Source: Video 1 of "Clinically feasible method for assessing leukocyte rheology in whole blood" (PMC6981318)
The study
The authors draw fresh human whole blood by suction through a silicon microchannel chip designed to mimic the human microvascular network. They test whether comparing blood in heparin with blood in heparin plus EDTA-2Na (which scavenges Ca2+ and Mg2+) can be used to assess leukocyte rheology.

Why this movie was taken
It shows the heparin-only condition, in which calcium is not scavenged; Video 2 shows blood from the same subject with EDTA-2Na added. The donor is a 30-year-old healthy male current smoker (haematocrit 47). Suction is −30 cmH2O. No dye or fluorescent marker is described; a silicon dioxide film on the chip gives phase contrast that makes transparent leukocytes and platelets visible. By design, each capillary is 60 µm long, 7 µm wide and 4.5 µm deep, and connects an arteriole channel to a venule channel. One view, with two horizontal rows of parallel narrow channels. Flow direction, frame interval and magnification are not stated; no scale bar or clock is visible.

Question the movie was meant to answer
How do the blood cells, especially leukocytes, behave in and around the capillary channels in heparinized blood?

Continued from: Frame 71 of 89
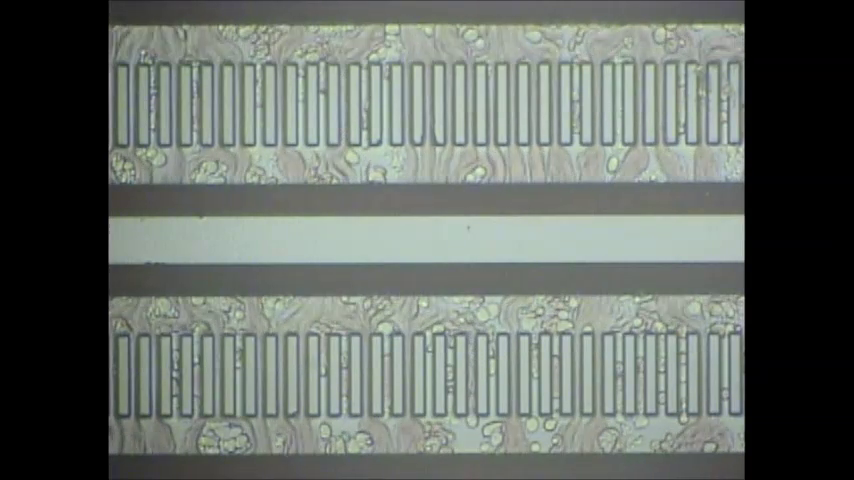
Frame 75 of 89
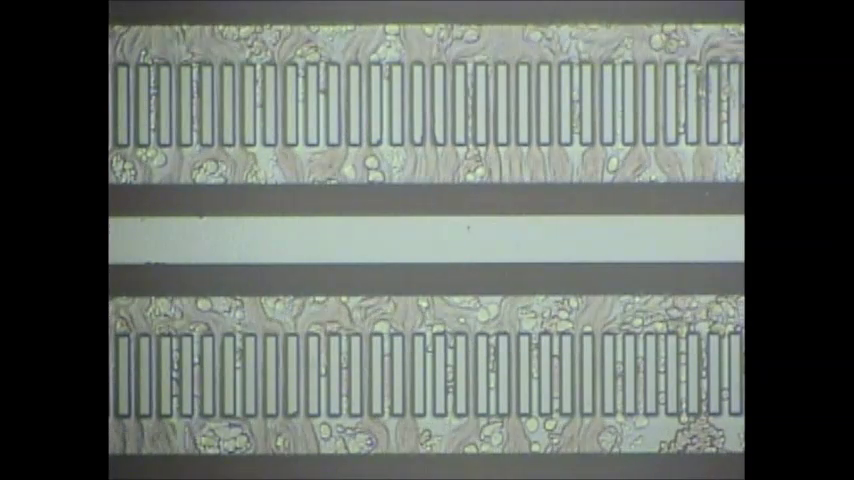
Releasing a leukocyte again reopens a plugged capillary in the middle of the upper row. The file that outlasted its neighbour's clearance now yields: a pale cell bulges from the outlet, comes free and rounds up within about a frame, and the channel behind it empties. The cell then drifts until it rests against another pale cell at the far wall and stays there, consistent with leukocyte–leukocyte adhesion, though the flow there is weak.

A few capillaries along, a small pale cell crosses the inlet channel into a streaming entrance, and that channel fills with a file. Its outlet stream breaks into separate red cells that pile onto the pale cells already held below.

At the far end of the lower row, the recently recovered path closes in the same way: a rounded pale cell seats on the entrance, a file appears below it, cells crowd the inlets, and the broad outlet stream condenses into a compact clump beside clear plasma. Clumping there has now formed, dispersed and re-formed as this capillary closed and opened, strengthening the case for reversible, low-shear red-cell aggregation. In the middle of that row, the protruding leukocyte comes free and rounds up, and its capillary carries a stream again.

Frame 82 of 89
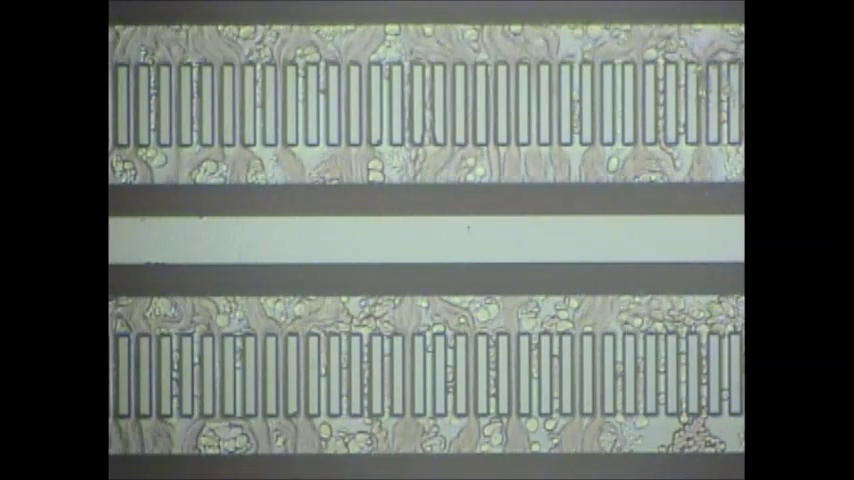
Leukocytes gathered near an entrance can seed a plug. Toward the far end of the upper row, pale cells, probably leukocytes, collect above a streaming capillary; one then moves down onto the entrance and deforms into it, and the red cells below become a file as the rest of the group disperses. One leukocyte is therefore enough.

In the middle, a pale body runs down the newer file in a few frames and joins the pale cells at the outlet. The capillary clears and its pile of red cells disperses, while the rounded cells remain. Weak red-cell contacts therefore yield before the leukocytes' attachments. Late on, small pale cells reach two nearby entrances, both capillaries fill, and their outlet streams become resolvable. The touching leukocyte pair holds, but a neighbouring pale cell leaves early, so retention differs between cells.

In the lower row, a pale cell perched at an entrance slips in and another middle capillary fills as separate cells crowd above it. A few channels along, the leukocyte already inside keeps pushing red-cell-free plasma ahead of it toward its outlet. At the far end the plugs persist and the clump tightens in plasma, consistent with red-cell aggregation at low shear.

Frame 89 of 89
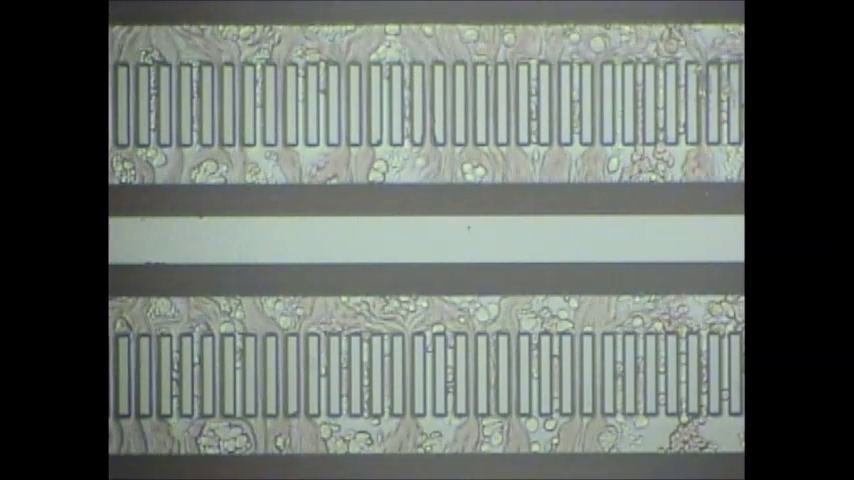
Blood keeps rerouting to the end of the movie, and a single leukocyte again sets a plug. In the upper row, a rounded pale cell that had stayed above a streaming capillary since the start detaches, stretches toward the entrance and seats there; the channel fills with a file in the next frame. Small, elongated cells then leave the outlet one at a time. Because the leukocyte is still at the inlet, these are probably slowed red cells, and flow has not been restored. Of the two nearby capillaries that filled earlier, one clears, with a pale cell just outside it, while the other stays filled. Toward the far end, another capillary fills and separate red cells collect below it, consistent with new stasis.

In the lower row, the middle inlet crowd becomes streams converging on open capillaries although most plugs beneath persist, supporting sideways diversion of stalled red cells. The leukocyte creeping through one of them has reached its outlet. The far-end clump shrinks but stays cohesive in plasma.

Pale groups at upper outlets hold as streams pass, consistent with adhesion. Overall, plugging in heparinized blood combines moving leukocytes that come and go with others that never yield, but the part played by Ca2+ and Mg2+ needs the EDTA comparison.

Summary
Suction drives heparinized blood from arteriole to venule channels through parallel capillaries. Red cells stream through, while rounder pale cells, probably leukocytes, control which capillaries stay open. Elapsed time is unknown, so times are frame numbers.

On average about half of the 58 fully visible capillaries were stalled, with no clear trend (26–34 at any time). Two populations differ. Twenty-five capillaries, 10 in the upper row and 15 in the lower, kept nearly the same static contents from frame 1 to 89. Most others cycled. A rounded pale cell drifted onto an entrance; red cells already inside slowed into a visible file (frames 22, 38, 53, 84). The leukocyte then deformed, entered and crept downstream with red cells ahead of and behind it. It rounded up at the outlet, and streaming resumed (frames 7, 23, 37, 70, 73). Plugs that formed and cleared within the movie lasted 5–43 frames, median about 12. Blood was continually rerouted.

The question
The movie answers this well for leukocyte mechanics. Usually one leukocyte, not a stack, closes a capillary, and its exit under the same suction reopens it. Stalled files are largely red cells, and red cells also back up at the inlets and divert sideways. After release, many leukocytes drift slowly across the outlet channel and leave; others join pale groups that hold while red cells stream past (frames 12, 45, 89), which suggests adhesion. Cell types are unlabelled, and drag from shallow walls could also slow released cells. This movie alone cannot show dependence on Ca2+ or Mg2+.

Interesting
1. Fixed and moving plugs may have different causes. In the companion EDTA movie of the same donor's blood, only 2 of 56 capillaries stayed blocked throughout and about 14% were stalled on average, against 25 of 58 and about 53% here. Plugs that came and went lasted similar numbers of frames (median about 10 against 12). Cation-dependent adhesion or aggregation may therefore fix cells in place, while simple deformation sets the passing time. Confidence is low to moderate: one donor, one clip each, and unknown frame intervals and stage of the run. Integrin and αIIbβ3 blockers, with CD45 and CD41 labels to identify the fixed material, would test it.

2. The red-cell clump at the far-end outlet of the lower row follows one capillary. It forms when a leukocyte closes the entrance (frames 14, 41, 74) and disperses when that cell leaves (25, 65). This probably reflects low-shear red-cell aggregation by plasma proteins; confidence is moderate. Washed red cells, with and without fibrinogen, would test it.

3. A leukocyte that sat above an upper-row entrance from frame 1 detached near frame 82 and plugged the capillary at 84. Cells held in the inlet channel may thus be a reservoir for later plugs. Confidence is moderate. Faster imaging of labelled leukocytes, with and without β2-integrin blockade, would show whether adhesion holds and then releases them.

